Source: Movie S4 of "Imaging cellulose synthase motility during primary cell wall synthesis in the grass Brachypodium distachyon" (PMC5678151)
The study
The authors made lines of the grass Brachypodium distachyon carrying GFP-tagged cellulose synthase subunits (CESA), image the tagged particles in living seedlings, and test inhibitors of microtubules, actin and cellulose synthesis. Arabidopsis hypocotyl is used for comparison.

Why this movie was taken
It is the microtubule-inhibitor condition. A dark-grown seedling expressing mEGFP-BdCESA3 in a wild-type background was treated with 30 nM oryzalin for 30 min, and the mesocotyl (first stem internode) was filmed. Single greyscale channel: brightness is GFP-BdCESA3. The paper describes tagged complexes as small puncta at or near the plasma membrane; Golgi bodies and vesicles in the cytoplasm also carry label and can come close to the membrane. TIRF microscope, 60x objective, sub-critical illumination angle. One panel, 150 frames, 0.5 s exposure, one frame every 1.6 s, about 4 min in total; played at 45 times real time. No clock or scale bar is visible in the frames shown.

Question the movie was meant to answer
How do GFP-CESA3 particles behave in mesocotyl cells after treatment with a microtubule inhibitor?

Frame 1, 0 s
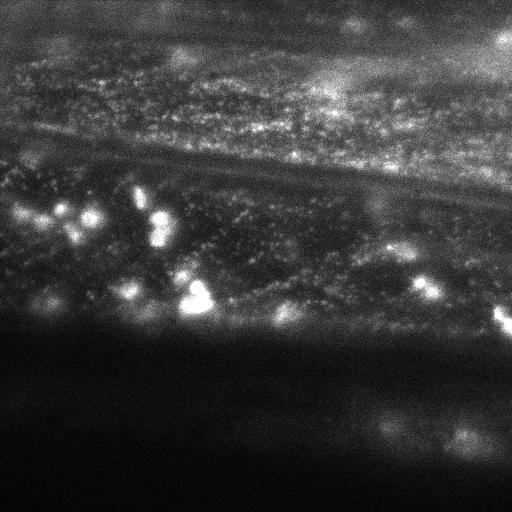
The dark-grown mesocotyl is an elongating internode, and its long cells build walls by spinning cellulose at the plasma membrane. CESA3 is a subunit of the cellulose synthase complex. In other plants, complexes assemble in the Golgi, reach the membrane by vesicle, and glide at a few hundred nanometres per minute, apparently pushed by the glucan chains they polymerise. Cortical microtubules serve mainly as guides and help mark delivery sites. Oryzalin binds tubulin and blocks microtubule growth, so the experiment asks whether complexes keep moving, and along what paths, when that guide is weakened. The dose is low and microtubules are unlabelled, so how many remain is unknown.

After 30 min of drug, both neighbouring cells still hold GFP-CESA3 puncta at or near the membrane, on either side of the unlabelled strip where their side walls meet. Puncta are dense in one cell and sparser in the other, perhaps partly because the membranes lie at different depths. Some still line up in short rows, including an oblique one in the sparser cell, which could reflect surviving microtubules, older tracks or chance. The much larger, brighter bodies, some clustered, are probably Golgi or other CESA-containing compartments in the cytoplasm beneath. A single frame cannot show whether the complexes are moving.

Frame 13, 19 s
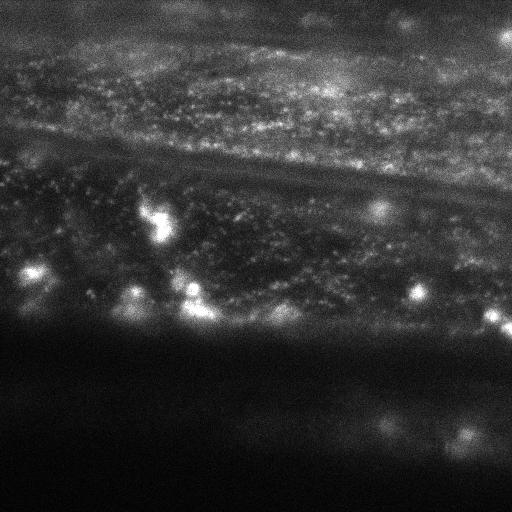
The cells still move their internal compartments actively after 30 min of oryzalin, while the CESA3 puncta at the membrane hardly shift. In the sparser cell, large labelled bodies cross the middle of the cell and are gone within seconds, and the group of five near one end breaks up and leaves. Others, such as the pair nearby and the cluster along the cell's outer edge, stay put and only change shape. This stop-and-go traffic supports the reading of Golgi or other cytoplasmic compartments. In plants generally, myosin carries these along actin, so a tubulin drug should largely spare it; actin is not labelled here.

Many puncta, the short rows in the denser cell and the oblique row remain recognisable at 19 s, so the rows are not momentary alignments. That does not mean synthesis has stopped: at speeds typical of other plants, a complex would glide only about 0.1 µm in this time. Judging gliding needs minutes.

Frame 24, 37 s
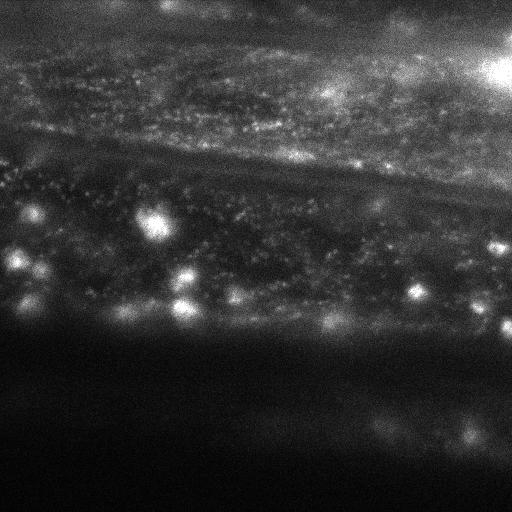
The cells keep carrying CESA3-labelled compartments over long distances, in runs that start and stop. In the sparser cell, one body leaves the outer edge just after 19 s, crosses obliquely toward the cell's near end in about 10 s, then parks from 30 s on. Another arrives at the opposite end by 22 s and stays, while the large body near its centre rounds up without leaving. Such directed runs and halts fit Golgi carried along actin, probably still working despite the drug. The body near the shared side wall fades in place, more likely sinking away from the membrane than losing its CESA3.

At the membrane the complexes work on another timescale. Puncta along the side wall and in the denser cell's short row shift by only about a third of their own width in these 18 s. Followed from the start to 37 s, typical puncta in both cells have moved about two thirds of a width, nearly three times as far as in the paper's mesocotyl treated with DCB, a cellulose synthesis inhibitor. The complexes are therefore gliding, as expected if they are still making cellulose. Puncta harder to resolve by 37 s lie partly under haze from passing compartments, which is not evidence of removal.

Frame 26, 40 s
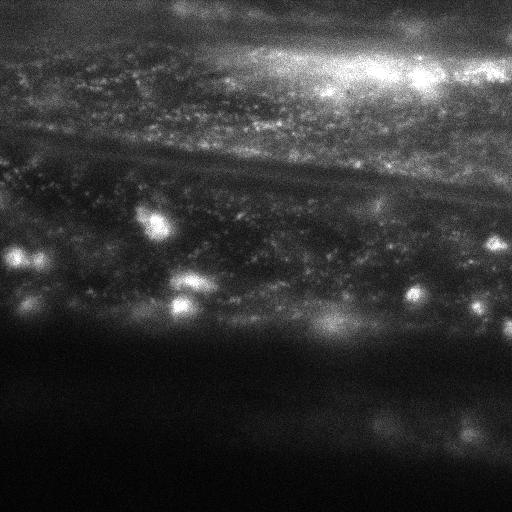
The denser cell is now streaming too: a crowd of CESA3-labelled compartments enters along its far side wall and within about 3 s spreads along roughly half the visible cell length, its hazy front leading and separate bright bodies resolving behind. New protein could not accumulate that fast, so this is existing CESA3 being carried in, probably as Golgi bodies in a cytoplasmic strand drawn along actin bundles. The side-wall puncta and the short row stay fixed meanwhile, so neither a focus shift nor whole-cell movement explains it.

In the sparser cell, a small compartment travels to the upper member of the stacked pair and overlaps it by 40 s, which could be clustering or just passing; fusion is not shown. A diffuse patch at the shared wall of the denser cell vanishes in under 2 s, leaving sharper puncta there, which supports passing compartments as the source of the earlier haze. Three seconds is too short to judge gliding.

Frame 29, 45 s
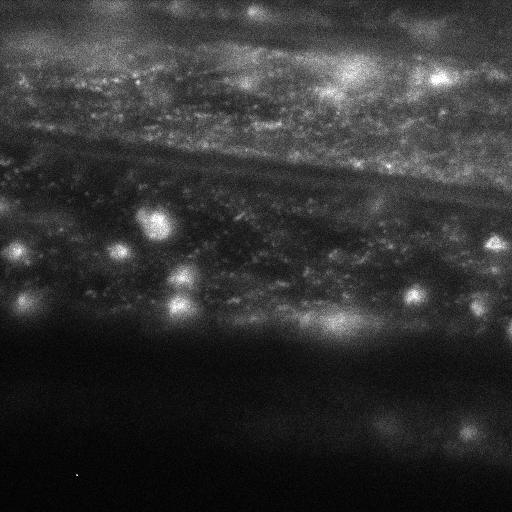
The denser cell's streaming crowd proves to be a passing pulse. Within 2 s of 40 s most of the CESA3-labelled mass has left the far side wall, and its hazy front runs on along the cell while separate compartments arrive behind it at 43 s. Clearance this fast means transport along the cell or out of the illuminated layer, not CESA3 breakdown. The traffic probably still runs on actin.

In the sparser cell, the compartment that overlapped the upper stacked body was passing, not clustering or fusing: it emerges on the other side by 43 s and moves about two body widths in the next 1.6 s, while the stacked pair stays. One member of the side-by-side pair near that end disappears by 42 s, yet its partner remains, so neighbouring compartments are engaged or released independently.

The side-wall puncta, the short row and the oblique row hold position throughout, as expected of membrane complexes over 5 s, with or without slow gliding.

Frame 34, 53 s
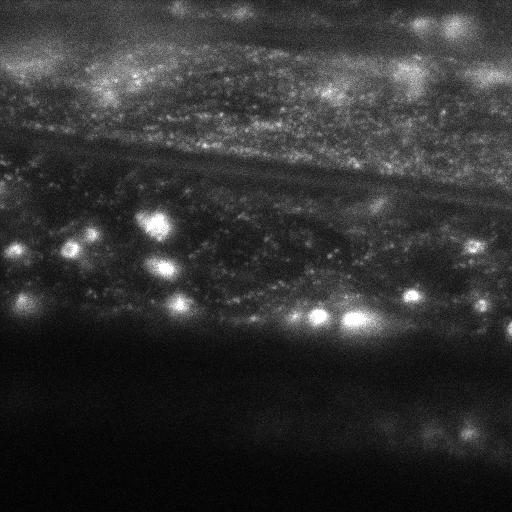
The cells keep their membrane and cytoplasmic pools of CESA3 moving on different timescales. In the sparser cell, the compartment that had slipped past the stacked pair travels on, and another that appears near the outer edge at 48 s follows, ending beside it. The upper stacked body now creeps away from its partner, while a body at the opposite end moves about one body width and halts by 50 s. Several compartments look ring-like at 53 s, a profile familiar from CESA-labelled Golgi in Arabidopsis, which strengthens the Golgi reading. The haze along the outer edge resolves into separate bodies, probably as they approach the membrane, though slightly sharper focus may contribute.

In the denser cell, one bright compartment leaves between 48 and 50 s and others crowd in along the far side wall, yet another stays parked among them. Streaming is therefore recurrent, and not every organelle is carried along.

Side-wall puncta and the short row hold position; 8 s cannot reveal slow gliding.

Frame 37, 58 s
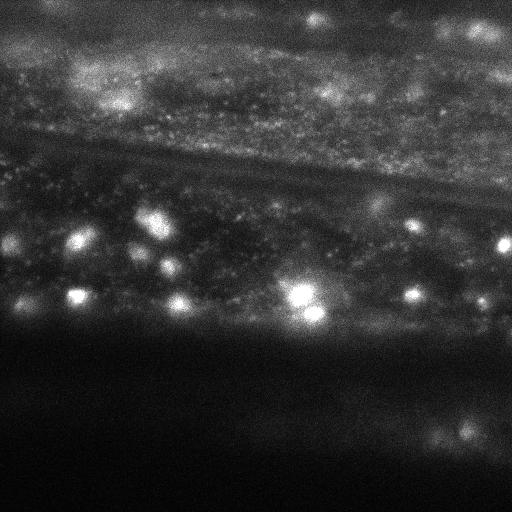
The sparser cell is driving neighbouring compartments independently, so CESA3 bodies pass one another instead of moving as one mass. Along the outer edge, the larger of two bright bodies barely moves until 54 s, then sweeps across its smaller neighbour, overlaps it at 56 s and emerges on the other side by 58 s, so this too was passing, not fusion. Another crosses obliquely toward the shared wall at a steady pace, yet two near the edge stay parked. The cell is probably engaging each Golgi separately with actin.

The lower stacked body draws out and separates into two, more likely overlapping Golgi parting than division, while the nearby side-by-side pair closes into one outline. A compartment absent at 54 s appears near the edge by 56 s, probably rising from deeper cytoplasm.

In the denser cell, another far-wall pulse spreads at 54 s and largely clears by 58 s. Side-wall puncta stay put; glare now hides much of the oblique row, so its dimming is not evidence of loss.

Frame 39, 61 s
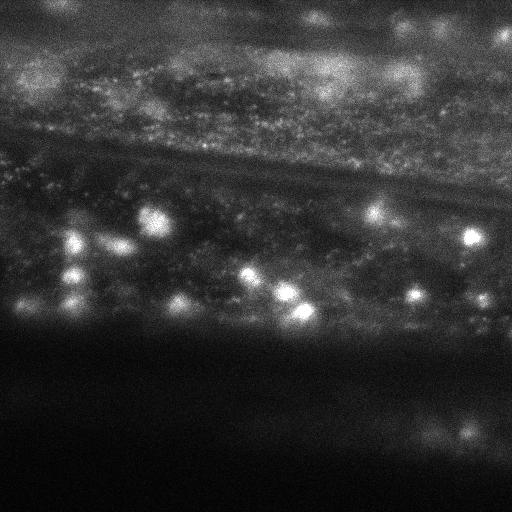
The sparser cell keeps releasing CESA3-labelled compartments one at a time. From the bright group on the outer edge, a body separates and covers most of its path by 59 s, then nearly halts by 61 s, while the two left behind only creep the same way. Fast runs ending in pauses fit Golgi engaging actin intermittently. Nearer that end, another outer-edge body draws out and resolves into two, one moving inward; overlapping compartments coming apart is likelier than division. Two small bodies beside the closed pair become one elongated profile and a brief smear, so merging, passing or departure cannot be told apart.

In the denser cell, a new streaming pulse appears as a streak along the far side wall at 59 s and spreads into broad patches by 61 s. Where earlier haze thins, fine puncta reappear, some in short rows, so membrane complexes had been masked, not removed. Side-wall puncta remain in place, because their slow glide covers almost no distance in 3 s.

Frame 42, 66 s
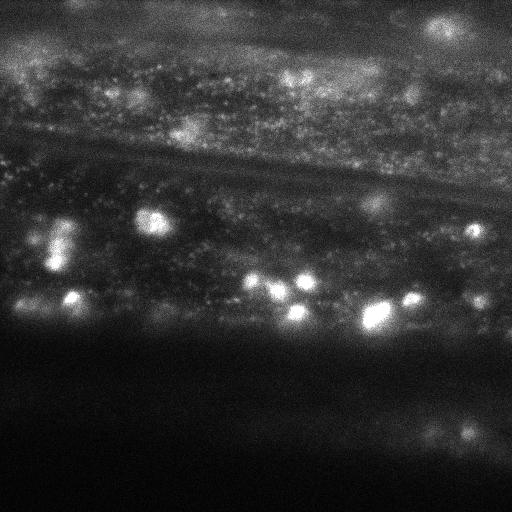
The sparser cell is gathering CESA3-labelled compartments at one end. The elongated profile beside the closed pair reaches the upper stacked body by 62 s, while the middle member shifts toward the cell's near end. By 66 s they form a tight column with distinct lobes, so they overlap or cluster rather than demonstrably fuse. The closed pair again shows two lobes, which also argues against fusion. A faint body at the outer edge becomes large and very bright between 62 and 66 s, probably as one or more compartments rise or travel into the illuminated layer; new synthesis would be too slow.

In the denser cell, the far-wall pulse thins again, while a compartment crosses obliquely toward the shared wall, covering about a body width by 64 s and then slowing. Cytoplasmic transport, probably along actin, therefore runs across the cell as well as along it.

Side-wall puncta hold position, and fine puncta emerge where haze clears; gliding remains unresolved over 5 s.

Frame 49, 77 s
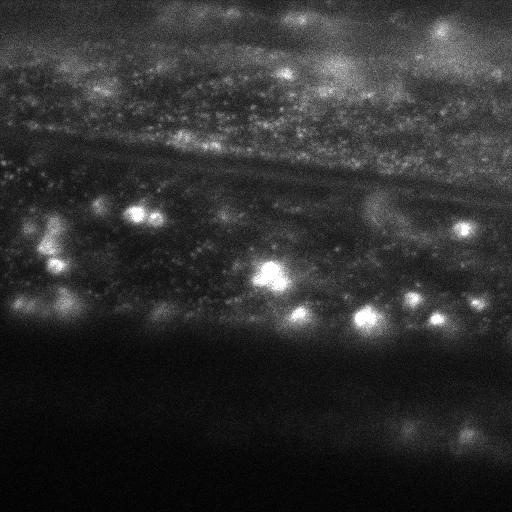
The sparser cell switches single CESA3 compartments from parked to very fast transport while others nearby cluster. From the bright group on the outer edge, one body separates at 67-69 s. At 70 s a streak several body widths long runs obliquely past that spot toward the shared wall; at 72 s a short curved smear lies just beyond its end, and by 74 s it too is gone. The streak is probably this body moving within one exposure, a speed that fits myosin-driven transport on actin rather than membrane gliding. Farther along the shared wall, a faint body stays put until 75 s, then smears along a curved path.

Three mid-cell compartments close up by 69 s and remain lobed, so they are clustered, with no sign of fusion. The former closed pair opens into three bodies, so it hid a third or was joined by one from deeper cytoplasm.

In the denser cell, a compartment spreads along the shared wall while fine puncta, some in short rows, persist. The puncta keep gliding at their own slow pace: between 37 and 77 s typical ones in both cells move a little over half to three quarters of their width.

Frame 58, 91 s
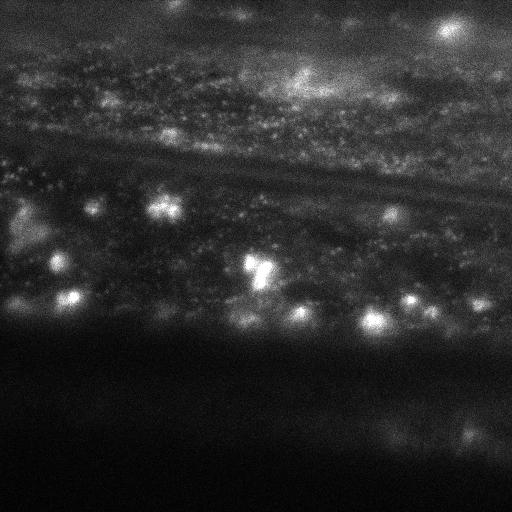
The sparser cell keeps breaking up its clusters of CESA3-labelled compartments, as expected of separate Golgi that touch without fusing. The end column holds until 83 s, then its upper members spread into a hazy patch nearer the cell's end by 86 s while the lowest stays. The central cluster opens into a small and an elongated body, and the pair nearby closes into a lobed group.

Near the shared wall, a compartment parked until about 82 s then travels along the cell at a nearly steady pace, covering about three body widths by 91 s. It dims on the way, probably sinking from the illuminated layer. A compact body occupies the area of the curved smear by 82 s, then moves the same way and is lost by 90 s.

In the denser cell, another far-wall pulse brightens by 90 s. Beneath this traffic the complexes continue to glide, by about two thirds of a punctum width between 53 and 91 s. In the denser cell they run close to the cell's long axis, in the sparser cell obliquely to it, and neighbours travel in opposite directions, so drift of the whole cell cannot explain the motion.

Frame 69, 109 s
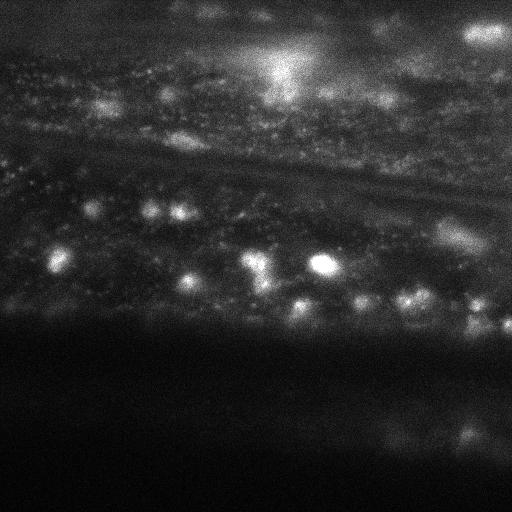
The sparser cell keeps switching individual CESA3 compartments between anchorage and transport. A very bright one stays at the outer edge until 106 s, then is launched inward. By 109 s it lies several body widths away, while a smaller neighbour remains near its old place, so these were separate organelles. Another leaves the edge after 98 s, runs obliquely toward the cell's near end and is parked by 102 s. Such bursts and stops again fit Golgi on actin; work with microtubule inhibitors in other plants suggests microtubules are not directly needed for streaming (PMC3402901).

Near that end, a body approaches its neighbour by 98 s and joins it in one elongated profile that lasts to 109 s: association or overlap, not proven fusion. The compartment that dimmed near the shared wall lingers as haze in place, supporting sinking. The elongated body seen farther along at 109 s could be it resurfacing, or another.

In the denser cell, streaming surges again at the far wall by 109 s. Side-wall puncta and the small oblique group persist. Over the 32 s since 77 s typical membrane puncta advance about half a width, so the complexes glide on at an unchanged slow pace.

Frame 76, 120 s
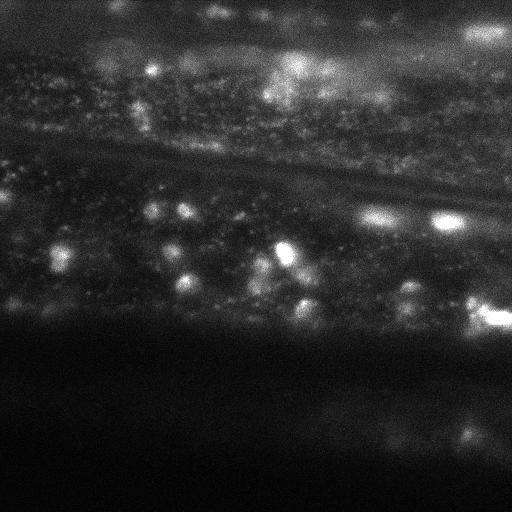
The sparser cell is now carrying CESA3 compartments in file beside the shared wall, as if along a common cytoplasmic strand. A bright one appears there at 110 s, pauses and is gone by 115 s. Two others enter about where the hazy elongated body had lain, and by 120 s both run toward mid-cell, drawn out along their path. At least one covers more than a body width in 1.6 s, far too fast for membrane gliding, so myosin on actin is probably still working. On the outer edge at the far end, a very bright elongated mass moves into view from 115 s and lies there by 120 s, so cargo reaches this cell from beyond the field on both flanks.

The very bright body launched inward earlier creeps on and by 115 s resolves into two, which overlap again: it hid a second compartment or was joined by one. From the row of three nearby, one leaves after 112 s and reaches the cell's near end by 120 s while its neighbours stay parked.

In the denser cell, the compartment spread along the shared wall dims to a thin streak, either puncta it had masked or its own remaining signal. Membrane puncta and the small oblique group persist.

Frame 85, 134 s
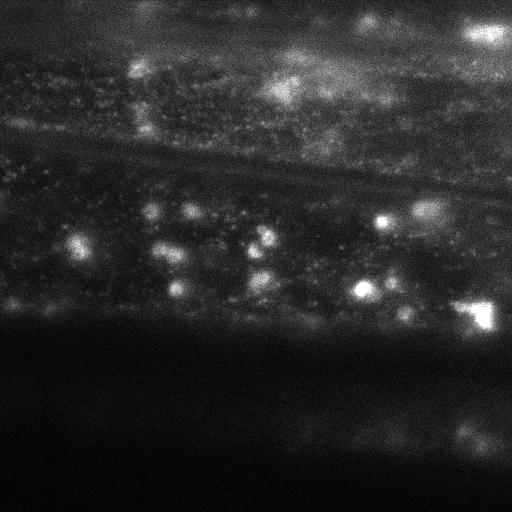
The sparser cell is breaking up its central CESA3 cluster and passing members to other groups, as expected of separate Golgi that can engage actin independently. The very bright overlapping pair lines up into a rod by 125 s, and by 128-130 s smaller bodies, one clearly ring-like, stand apart. Ring profiles further support Golgi over fused compartments. One body leaves toward the neighbouring column and by 131 s lies against its middle member, two lobes still visible.

Of the two runners beside the shared wall, the leader dashes on and fades by 122 s, while the follower brakes and parks. At 130 s a compact body separates there, then halts; its partner turns hazy, probably sinking. Another bright body appears near the outer edge between 131 and 134 s, too suddenly for new synthesis.

In the denser cell, the thin shared-wall streak largely fades by 128 s, so it was probably mostly leftover compartment signal. Fine puncta persist and glide: between 91 and 134 s a typical one in either cell moves about two thirds of its width, while nearby compartments cross several of their own widths in seconds.

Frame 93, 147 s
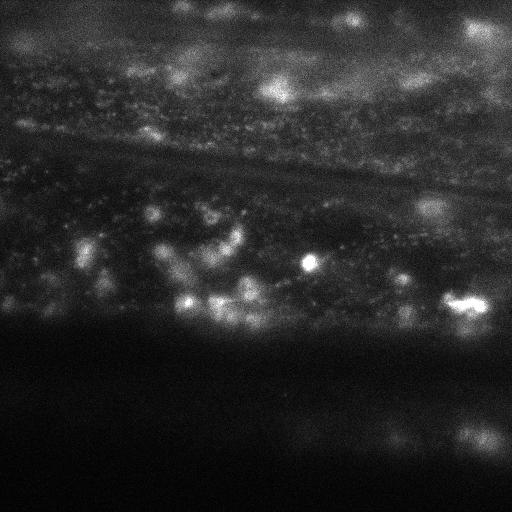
The sparser cell now shows bulk streaming as well as single-organelle transport. At 144-146 s a hazy mass of CESA3-labelled compartments appears at the outer edge, and within about 3 s it spreads inward as several lobed bodies around the central cluster. That is too fast for new synthesis, so existing compartments, probably Golgi, are arriving along the cell or from deeper cytoplasm, presumably on actin.

Single launches continue. The bright body near the outer edge sits until 136 s, runs several body widths inward by 139 s, then nearly stops. The compact body beside the shared wall dims and opens into two that fade separately, so it was probably overlapping organelles sinking or leaving. One lobe of a mid-cell pair breaks away by 139 s and joins a neighbouring body by 141 s.

In the denser cell, the far-wall pulse thins at 141 s and spreads again by 147 s. In the sparser cell a short oblique row of puncta stands out from 139-141 s between the cluster and the halted body. Puncta lay along about the same line at the start, so this looks like an old path still in use. Across both cells typical puncta glide about half a width between 109 and 147 s.

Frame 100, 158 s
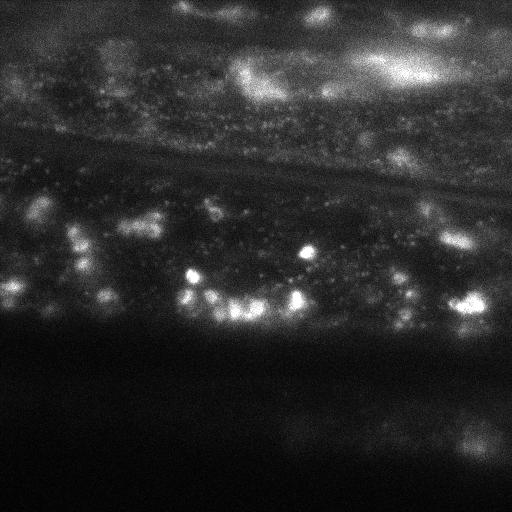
The sparser cell is redistributing its CESA3 compartments, dispersing the central cluster while another group forms nearer one end. By 150 s several members smear into a streak reaching the column there. An outer-edge body launches after 150 s, runs obliquely inward, and by 157 s reaches a parked two-lobed body. They form a lobed group at 158 s, so contact is clear but fusion is not. A bright compartment steps off the edge group by 155 s, another spreads away along the edge, and one enters from the far end at 157 s. A small neighbour near mid-cell stays put, so release is still selective, as expected of individual Golgi engaging actin.

In the denser cell, a compartment probably travels along the shared wall, fast until about 150 s and then slower, although two bodies at 150 s leave its identity uncertain. Side-wall puncta remain after it passes, so this traffic does not visibly displace membrane complexes. Far-wall streaming surges again by 158 s. The complexes' own glide is far slower and adds only a small fraction of a punctum width in these 11 s.

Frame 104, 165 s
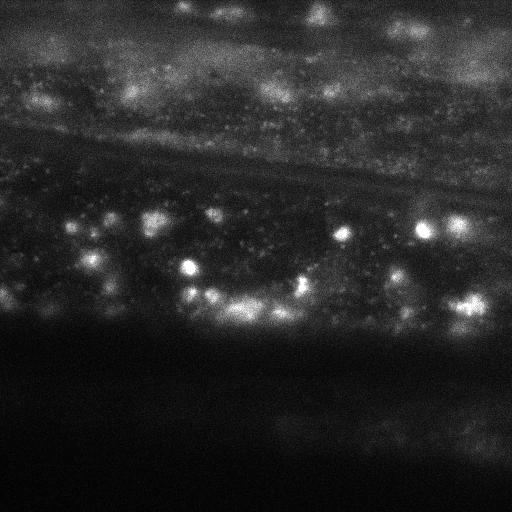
The sparser cell keeps starting and stopping its CESA3 compartments one by one. The bright body near mid-cell stays parked until 160 s, then moves obliquely toward the shared wall, covering about two body widths by 165 s. Behind it lies a short oblique row of fine puncta, and an outer-edge body draws out toward that row after 163 s. The two may share an actin track, though alignment alone cannot prove this. Near the far end, the elongated newcomer probably becomes the round body that holds near the shared wall from 160 s. Another appears beside it by 165 s.

The column near the other end breaks into separate bodies, while the group formed at 158 s compacts but stays lobed, again arguing against fusion.

In the denser cell, the far-wall pulse turns to haze by 160 s and thins to separate bodies by 165 s. The compartment beside the shared wall disperses or sinks within 2 s, and fine membrane puncta are visible there afterwards. Their gliding remains unresolved over 7 s.

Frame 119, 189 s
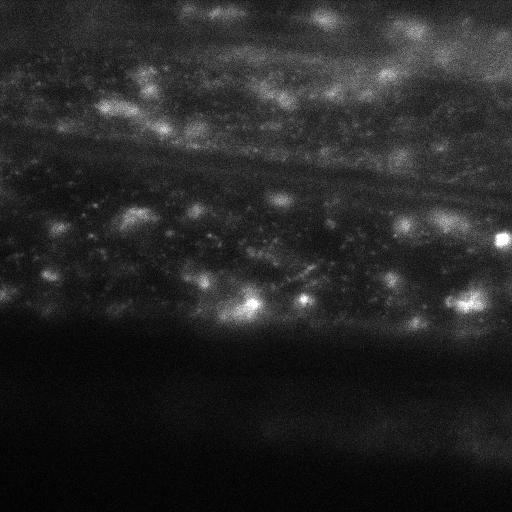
The sparser cell combines fast launches of single CESA3 compartments with slow group creep. The bright body above the outer-edge group smears inward at 166 s and is gone by 168 s; by 170 s a bright body lies near the cell's near end with a faint oblique trail behind. They may be the same organelle, though this is uncertain; the latter slows and reaches the edge of view by 181 s. After 176 s the lobed group and its small neighbour near the shared wall creep about a body width toward that end, while the far outer-edge group stays, so this is not whole-cell drift. The bright mid-cell body shows a ring profile at 181-184 s, as Golgi do, and has left its place by 189 s.

At 173 s, edge compartments draw out into a pointed extension along the oblique row of puncta, then pull back. The row is clearer at 189 s. One possibility is the Arabidopsis route in which moving Golgi stretch a tail anchored to a cortical microtubule and leave small CESA compartments there (PMC10656550); older puncta on a surviving track could look the same.

In the denser cell, far-wall haze peaks near 176 s, then thins, while compartments gather into a file slanting to the shared wall. Puncta have dimmed enough that their glide over 24 s is hard to measure.

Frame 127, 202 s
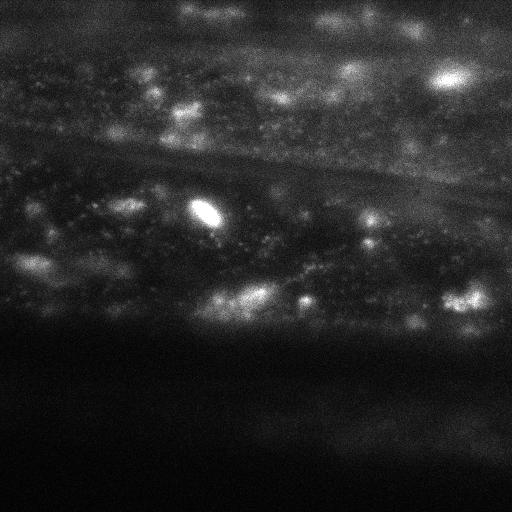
The sparser cell abruptly carries an exceptionally bright body into its middle. Absent at 197 s, it first shows as haze near mid-cell at 198 s, is brilliant at 200 s and moves about a body length toward the shared wall and near end within 2 s, too fast for CESA3 synthesis or membrane gliding. The haze-to-bright sequence suggests it rises from deeper cytoplasm as it runs. It is probably Golgi, perhaps several together, on actin, though its unlobed, saturated outline leaves an autofluorescent plastid possible. Another bright body, parked at the far edge of view since about 184 s, leaves after 200 s; both are present then, so they are separate organelles.

At the near end, a hazy body appears by 195 s, drifts inward and thins by 202 s, probably sinking, as another enters. A small neighbour creeps into the outer-edge group, which stays lobed.

In the denser cell, the slanting file compacts beside the shared wall by 197 s, then a lobed body moves back inward, so this gathering was temporary.

Side-wall puncta stay close to their places, as slow gliding predicts over 13 s; the oblique row persists but looks less regular, which could be gliding or flicker.

